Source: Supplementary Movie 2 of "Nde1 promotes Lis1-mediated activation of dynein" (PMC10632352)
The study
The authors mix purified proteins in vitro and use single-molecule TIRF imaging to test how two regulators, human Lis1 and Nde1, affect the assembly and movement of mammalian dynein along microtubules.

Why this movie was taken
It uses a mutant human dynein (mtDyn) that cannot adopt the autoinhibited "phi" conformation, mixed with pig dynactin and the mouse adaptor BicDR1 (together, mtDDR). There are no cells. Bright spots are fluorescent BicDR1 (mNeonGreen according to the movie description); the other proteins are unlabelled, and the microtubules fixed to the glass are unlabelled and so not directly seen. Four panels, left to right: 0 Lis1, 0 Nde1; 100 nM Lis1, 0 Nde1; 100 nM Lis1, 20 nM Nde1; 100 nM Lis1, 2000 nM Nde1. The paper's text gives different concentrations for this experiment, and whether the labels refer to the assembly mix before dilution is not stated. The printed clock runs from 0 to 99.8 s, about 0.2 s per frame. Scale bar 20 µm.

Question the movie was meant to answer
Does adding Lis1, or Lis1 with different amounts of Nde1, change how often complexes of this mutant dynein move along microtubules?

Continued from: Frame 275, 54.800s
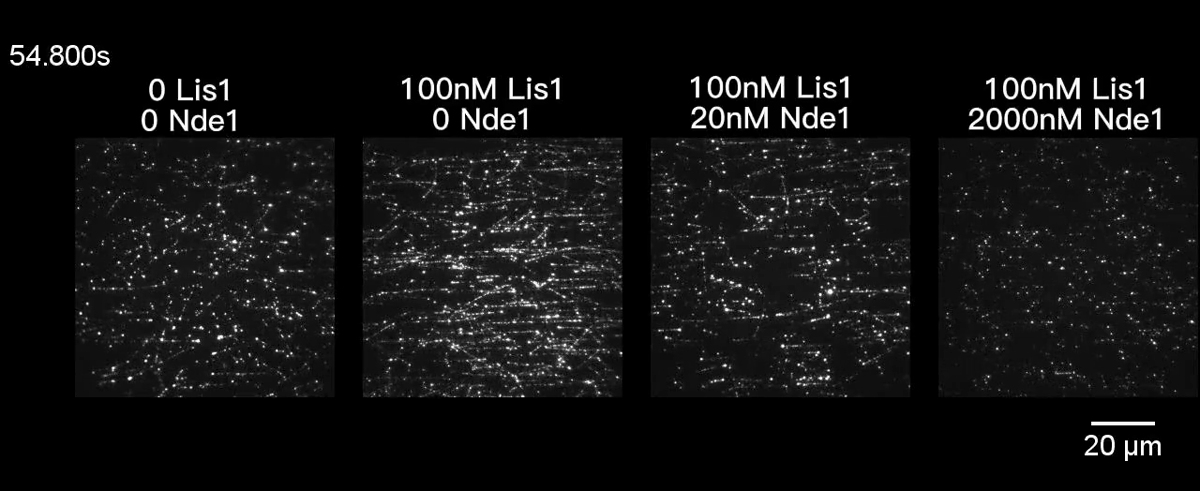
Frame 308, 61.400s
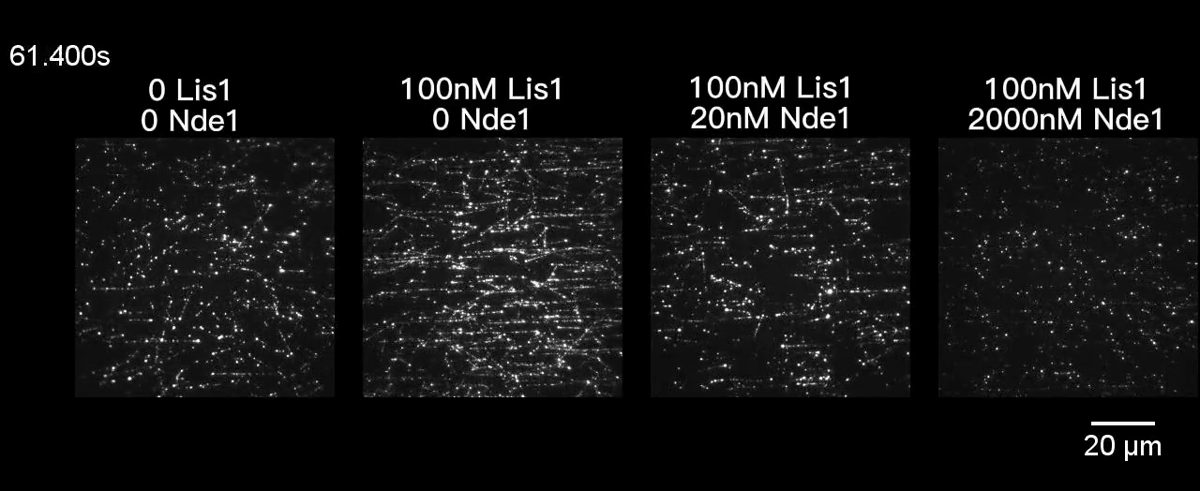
With Lis1 alone, BicDR1 collects on one arm of the crossing: the left arm thickens from a line of spots into a solid bar by about 60 s, probably motors slowed or held near the vertex. The right arm looks longer and steeper by 61.4 s, but a steep track has run through this place since the start beside a shallower one, so a change in which track carries complexes explains most of the new angle without a filament swinging. Some flexing near the vertex remains possible. Elsewhere a complex crosses nearly 10 µm of a full row at about 0.75 µm/s, so crowded tracks still pass fast motors.

Without regulators, a bright complex continues toward the end of its row. With 20 nM Nde1, complexes run in opposite directions on neighbouring tracks of the long row below the sparse centre, whose loading hardly changes. With 2000 nM, a slow bright complex reaches the fixed spot at its track end near 61 s.

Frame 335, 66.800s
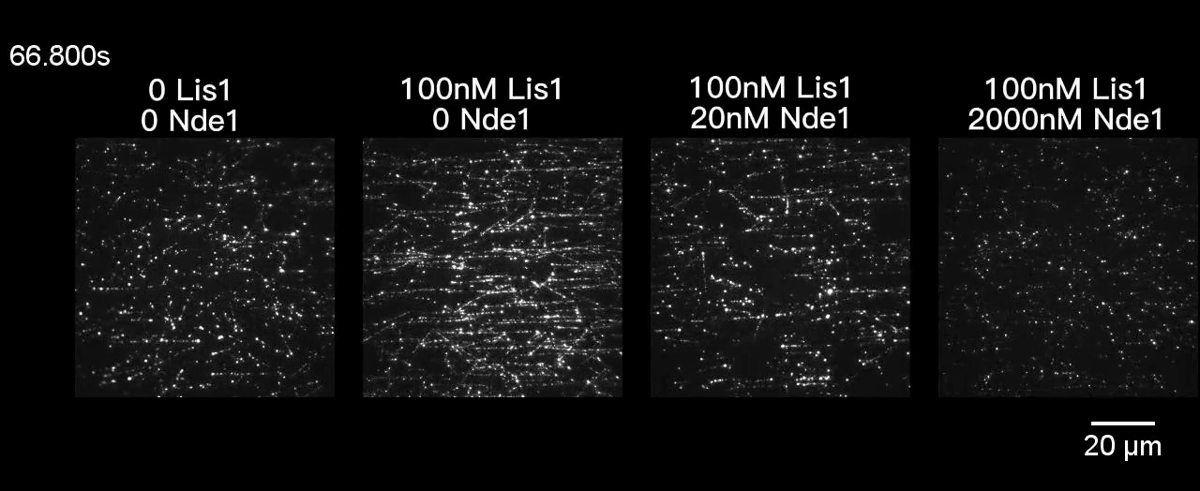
With Lis1 alone, complexes still walk along well-filled rows with no net loading or emptying. At the crossing the left bar persists while complexes pass up the thin lower arm toward the vertex, so that line marks motors arriving on one of the tracks that meet there. A slow spot partway along the arm shows that speeds differ even on one track. On a neighbouring row, the fast complex that set off near 53 s reaches the bright fixed spot at its end at about 66 s.

Without regulators, a complex runs along a long row at about 0.7 µm/s, while another pauses at about 64 s after walking several micrometres. With 20 nM Nde1, a complex begins a run of several micrometres at 60 s, and the long row below the sparse centre gains slightly as its complexes advance. With 2000 nM, dim complexes also keep walking, among many spots that hold still.

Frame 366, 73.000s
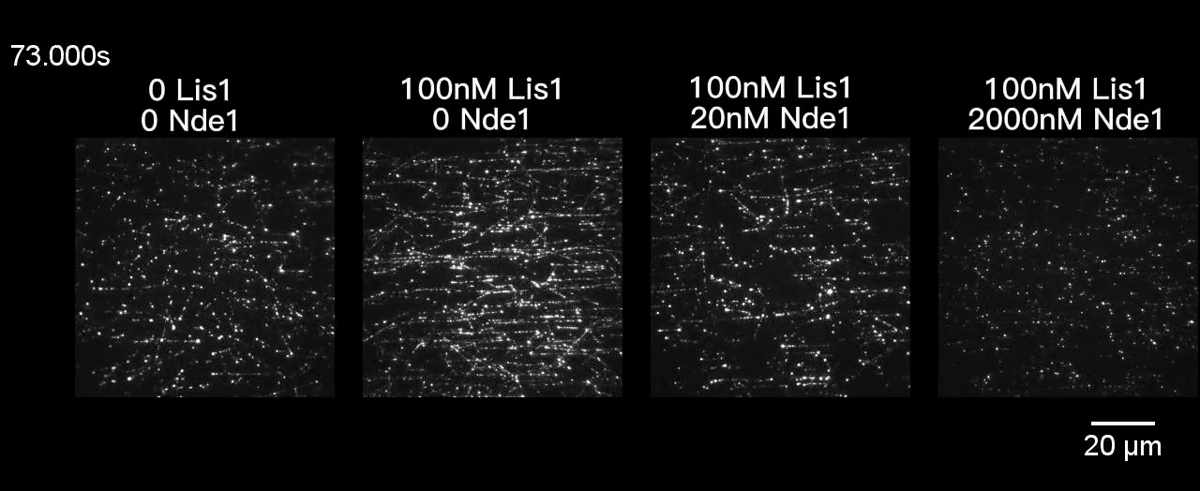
With Lis1 alone, a group of complexes walks down the oblique track above the densest rows. Its upper stretch thins after about 70 s as its lower continuation becomes a more even line, and the paths of single spots on this track slope the same way, so complexes are leaving one stretch for the next rather than detaching together. The direction is the one taken by earlier runs on this track, as fixed microtubule polarity requires. At the crossing the bar persists and motors still arrive along its lower arm.

Without regulators, the complex on the long row finishes a run of about 9 µm near 73 s, at 0.7 µm/s. With 20 nM Nde1, a complex that had held still since the early fifties walks off at about 68 s. With 2000 nM, a dim complex continues along its track at about half a micrometre per second. The ranking of bound BicDR1 is unchanged, but walking is common to all four mixtures.

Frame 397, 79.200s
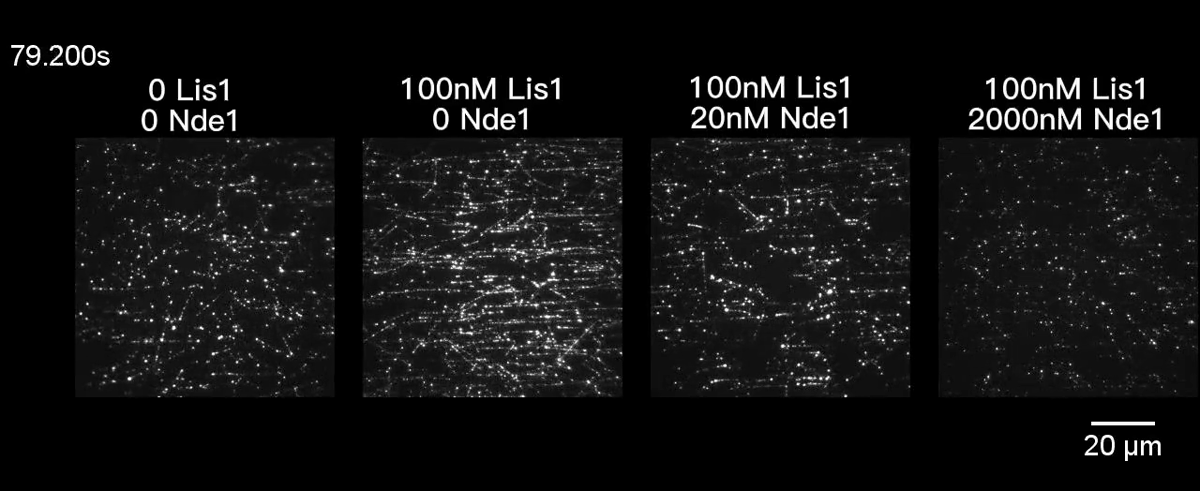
With Lis1 alone, complexes walk steadily along the oblique track left of the crossing, toward the row it meets at a sharp angle. The line looks more connected by about 76 s because several complexes happen to be close together on it; its total BicDR1 changes by only a few per cent, so neither a burst of landing nor a filament settling on the glass is needed. At the lower right of the dense rows, another group has entered an oblique track and is walking along it. The main rows stay full after nearly 80 s, so supply from solution still matches losses.

Without regulators, a bright complex that had paused at about 64 s resumes and reaches its track end at about 78 s. With 20 nM Nde1, a complex starts a new run at 78 s. With 2000 nM, a run of more than 12 µm finishes at a fixed end spot at about 78 s. The stop-and-go pattern is thus shared by all the mixtures.

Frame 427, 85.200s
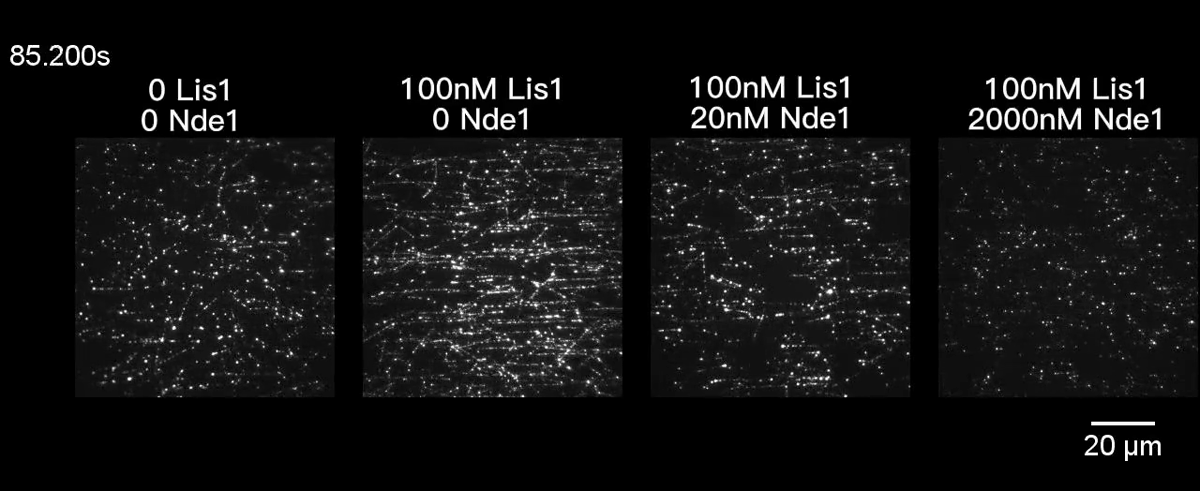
With Lis1 alone, a group of complexes walks along the oblique track at the lower right of the dense rows. The track turns from a nearly continuous line into a dotted one by 85.2 s, yet its total BicDR1 stays the same within a few per cent, so the complexes have respaced while advancing rather than been lost. The group moves at roughly 0.7 µm/s. At the crossing, the lower arm fades and returns because complexes come along it one after another, some fast and one slow and bright. The bar on the left arm holds its place.

With 20 nM Nde1, a complex runs along one row at about 0.7 µm/s, but the long row below the sparse centre does not gain overall. Without regulators, oblique tracks carry complexes as before. With 2000 nM, a dim complex completes a run of about 15 µm near 83 s. These runs are as clear as any without regulators, though the tracks they use are emptier.

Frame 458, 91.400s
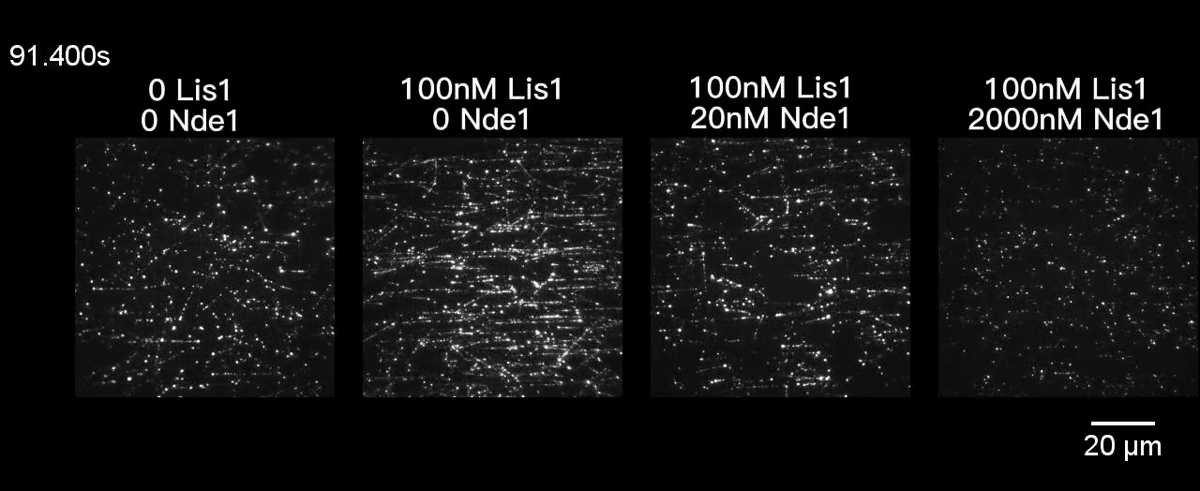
With Lis1 alone, the group of complexes on the oblique track at the lower right slows and bunches on its lower stretch, which becomes a bright, nearly continuous line by 91.4 s. The total on the track is almost unchanged, so this is walking complexes gathering at a slow place, with no new recruitment or shift of the filament required. On another row a complex reaches the bright fixed spot at the end of its track at about 89 s. At the crossing, the slow bright complex climbs the lower arm toward the vertex while the left bar persists.

With 20 nM Nde1, a run of about 8 µm reaches the end of its row near 91 s. With 2000 nM, another complex arrives at a fixed end spot at about 88 s. Without regulators, walking continues on a few rows. Lis1 alone therefore still shows the most bound complexes, but arrivals at track ends occur with excess Nde1 too, so high Nde1 does not abolish mtDyn motility.

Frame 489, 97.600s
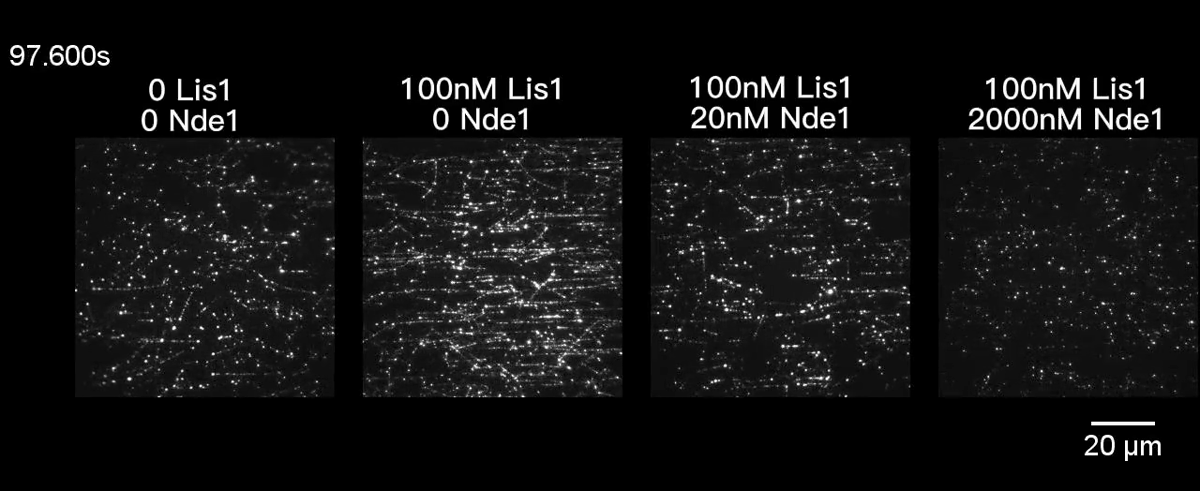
With Lis1 alone, complexes still walk along full rows near the end of the recording, so arrivals have roughly matched losses for almost 100 s. At the crossing, the slow bright complex on the lower arm reaches the vertex at about 95 s, at roughly 0.3 µm/s, and the right arm becomes slightly fuller as motors pass on toward its fixed end. The oblique track at the lower right loses its bright bunch and looks dotted again, with only about 5% less BicDR1, so most of its complexes have spread out rather than left.

Without regulators, a complex walks along an oblique track at about half a micrometre per second. Rows with 20 nM Nde1 change modestly. With 2000 nM, a bright complex that has walked about 15 µm since the late twenties, with pauses, reaches its track end near 96 s. The ranking of bound BicDR1 is stable, but active motors are present throughout in all four mixtures. Whether Lis1 makes runs more frequent depends on how much microtubule each field contains.

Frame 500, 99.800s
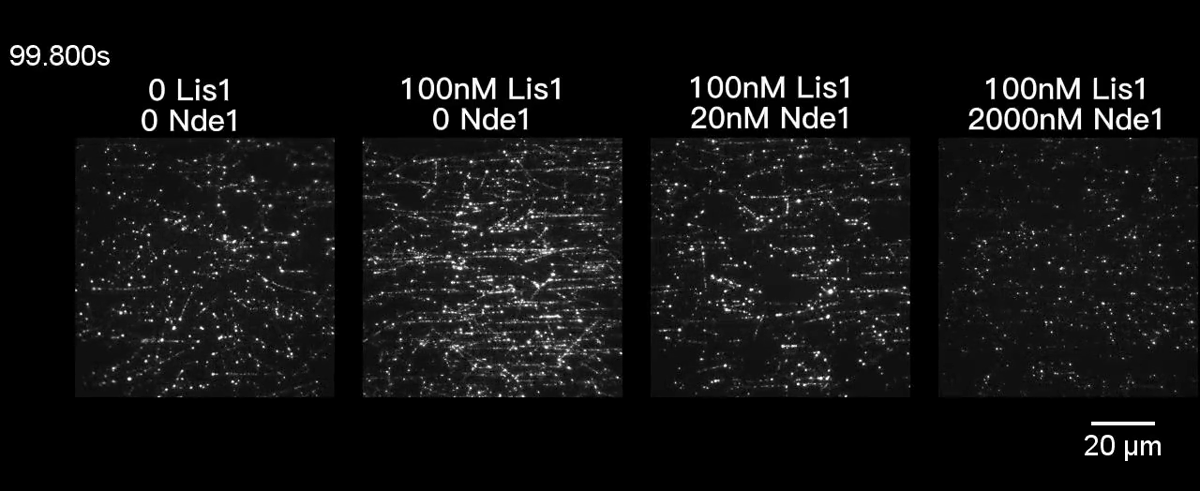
With Lis1 alone, walking BicDR1 complexes still fill the long rows as the recording ends. Over these 2.2 s the oblique track at the lower right looks continuous again, but its BicDR1 rises by only about 4%, so its complexes are mostly respacing as they walk. Fixed bright spots remain at the ends of many rows, consistent with motors held at minus ends.

Rows stay sparser with 20 nM Nde1 and dim with 2000 nM, so the ranking of bound BicDR1 lasts the whole recording. Motility does not follow that ranking. Runs longer than about 2.5 µm number roughly 330 with Lis1 alone, against about 150-160 in each of the other three mixtures, including 2000 nM Nde1, where they are the fastest. The Lis1-only field also shows about twice as much track in use as without regulators, so runs per length of used track are similar in the first three mixtures and about a third lower with 2000 nM. Nde1 therefore does not abolish walking by a dynein that cannot form phi. Whether Lis1 adds to it needs labelled microtubules and repeat fields.

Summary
Dynein walks processively toward microtubule minus ends once it joins dynactin and an adaptor, here labelled BicDR1. From 0 s, BicDR1 occupancy differed: Lis1 alone filled long rows along the unseen microtubules, no regulators and Lis1 with 20 nM Nde1 gave sparser rows, and 2000 nM Nde1 left dim, thin ones. This pattern lasted to 99.8 s without obvious net loading or depletion. Complexes walked in all four mixtures, one way on a given track, mostly at 0.1-0.4 µm/s and up to about 1 µm/s, often pausing and restarting. With Lis1 alone one complex covered more than 20 µm between 4 and 54 s and joined a bright fixed spot at its row's end. Many bright fixed spots lie at such ends and are probably motors held at minus ends; many others lie away from traffic, probably on the glass. With Lis1 alone, complexes also bunched and thinned where tracks crossed (22.8-42.8 s, then a lasting bar from about 60 s) and on side tracks (79.2-97.6 s), largely through walking rather than loading.

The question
Partly. Over the whole recording, runs longer than about 2.5 µm numbered roughly 330 per field with Lis1 alone, and about 150-160 without regulators, with 20 nM Nde1 and with 2000 nM Nde1. Thus Lis1 alone doubled runs per field, and adding Nde1 left about as many as with no regulators. However, the Lis1-only field also had about twice the length of track in use: per length of used track, runs were nearly equal in the first three mixtures and about a third lower with 2000 nM. Used track depends on both microtubule density and traffic, and crowding breaks up the tracking, so these are rough figures from one field per condition. The movie does not show that Lis1 or 20 nM Nde1 changes run frequency per microtubule, and it shows that even 2000 nM Nde1 leaves mtDyn walking. The companion movie of wild-type dynein behaves differently: there, Lis1 with 20 nM Nde1 gave about four times as many runs as Lis1 alone, in one field each, so Nde1's help probably depends on phi.

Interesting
First, complexes with 2000 nM Nde1 are dimmer but faster, with a median of about 0.3 µm/s against 0.2 in the others. Less crowding, fewer BicDR1 molecules per spot, or removal of Lis1 from the motor could explain this. Confidence is moderate, because display scaling may differ. Test by diluting the Lis1-only mixture and counting bleaching steps.

Second, bright fixed spots in the first three mixtures receive about three times as many runs as they release. This fits motors held at minus ends, and confidence is high for the end location but lower for polarity, since microtubules are unlabelled. Polarity-marked microtubules would test it.

Third, several complexes hold still for more than 10 s and then walk. They could be partly assembled, blocked, or held by Lis1. Confidence is high that the pauses occur, low on their cause. Label Lis1 and dynein and ask whether Lis1 leaves, or a second dynein joins, when walking starts.

